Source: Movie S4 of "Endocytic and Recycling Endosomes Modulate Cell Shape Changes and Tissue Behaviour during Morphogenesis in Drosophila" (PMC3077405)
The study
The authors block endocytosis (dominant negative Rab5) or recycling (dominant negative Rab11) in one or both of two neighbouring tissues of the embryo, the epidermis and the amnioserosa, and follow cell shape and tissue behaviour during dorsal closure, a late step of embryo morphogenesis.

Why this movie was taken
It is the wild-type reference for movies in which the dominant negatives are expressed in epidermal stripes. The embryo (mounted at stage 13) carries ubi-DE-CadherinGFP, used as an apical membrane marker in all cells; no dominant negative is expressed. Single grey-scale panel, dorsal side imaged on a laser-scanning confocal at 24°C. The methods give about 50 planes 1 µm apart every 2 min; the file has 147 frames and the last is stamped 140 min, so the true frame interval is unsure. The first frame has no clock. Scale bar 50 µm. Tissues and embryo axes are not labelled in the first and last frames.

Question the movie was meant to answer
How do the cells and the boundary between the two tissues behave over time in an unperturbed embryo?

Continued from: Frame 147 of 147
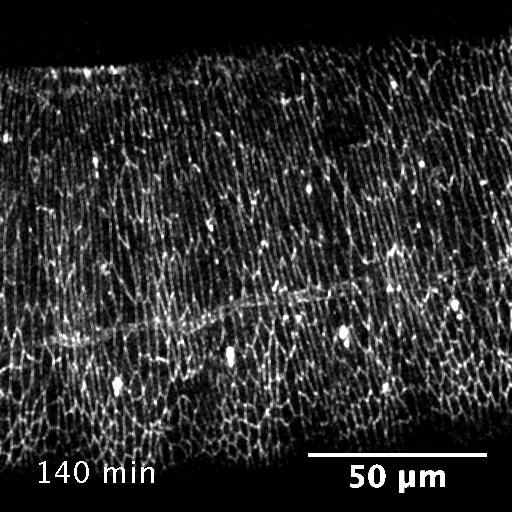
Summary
In dorsal closure, amnioserosa contraction pulls the epidermal flanks dorsally while cadherin junctions hold the tissues together. Other work adds an actomyosin cable and zipping; neither is directly seen here. Only one flank is visible.

The first 76 frames have no clock (0 min is frame 77); at the later 2 min per frame they span about 2.5 h. In frames 1–59, amnioserosa cells are broad, exchange area reversibly and show no net shrinkage (median visible apex about 140–180 µm²). Edge progress is uneven and partly reverses; much of it is bulk movement or rolling. Many junctions become crenulated and the edge stepped. From frames 59 to 105 (about 92 min), the amnioserosa truly shortens: edge and more dorsal junctions converge, apices fall to about 110 µm², most outlines smooth and the boundary becomes one arc. By 82 min apices are about 80 µm², and by 104 min cells lie flattened toward the edge in crowded rows, with constriction apparently outweighing pulsing. Epidermal cells lengthen dorsoventrally, while ventral ones stay compact. Rolling or bulk movement is again substantial after about 90 min. At 140 min only junctional patches remain visible, but completion is not seen.

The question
The movie answers this partly. Amnioserosa cells first fluctuate in area, then become smaller and shorter dorsoventrally as their tissue shortens (frames 1, 59, 105, 129). Epidermal cells become long and aligned over an increasing depth of the flank. They are not uniform at first: bright cadherin stripes repeat about every 24 µm (frames 1–17) and fade by about frame 46, a baseline to allow for in stripe experiments. The boundary changes from scalloped and sometimes stepped (frames 1, 59) to smooth (frame 105), without a visible tear.

The movie does not show fusion, the opposite flank or a reliable canthus. From about 76 to 102 min the amnioserosa, but not the neighbouring epidermis, drops below the imaged depth until a deeper stack recovers it at 104 min; with rolling, this limits late rates. Cadherin alone cannot reveal forces, endocytosis or recycling.

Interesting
1. Amnioserosa junctions are mostly smooth at frame 1, most crenulated around frames 38–59 and smooth again by about frame 80. Cells are then smaller, and median outline length falls from about 59 µm at frame 59 to 52 µm at frame 78 and 42 µm at frame 105. Pulling slack taut cannot alone explain outlines that are both smoother and shorter, so junction was probably removed, although tilt may hide some. Other work finds that ruffled amnioserosa junctions are removed by an endocytosis-dependent process [PMC6291457]. Tracking junction length in 3D and blocking Rab5 acutely would test it here.

2. Amnioserosa cells lose dorsoventral height in every interval after frame 59 while their width hardly changes, and later flatten row by row against the edge under thickened cadherin. Constriction may be directional, or cells may be tucking under the epidermis. I am moderately sure of flattening, less of its cause, since tilt contributes. Cross-sections with a myosin marker would distinguish these.

3. At 104 and 140 min, bright ventral patches repeat about every 32 µm near a lengthwise line that appears only with the deeper stack and looks double-walled by 140 min. They may be segmental tracheal or sensory structures beside a tracheal trunk. The early stripes are only 24 µm apart; the flank lengthens by roughly 11–15% meanwhile, too little to match them, so the two patterns may differ. The spacing is clear, the identity a guess. Tracheal and sensory-organ markers would settle it.

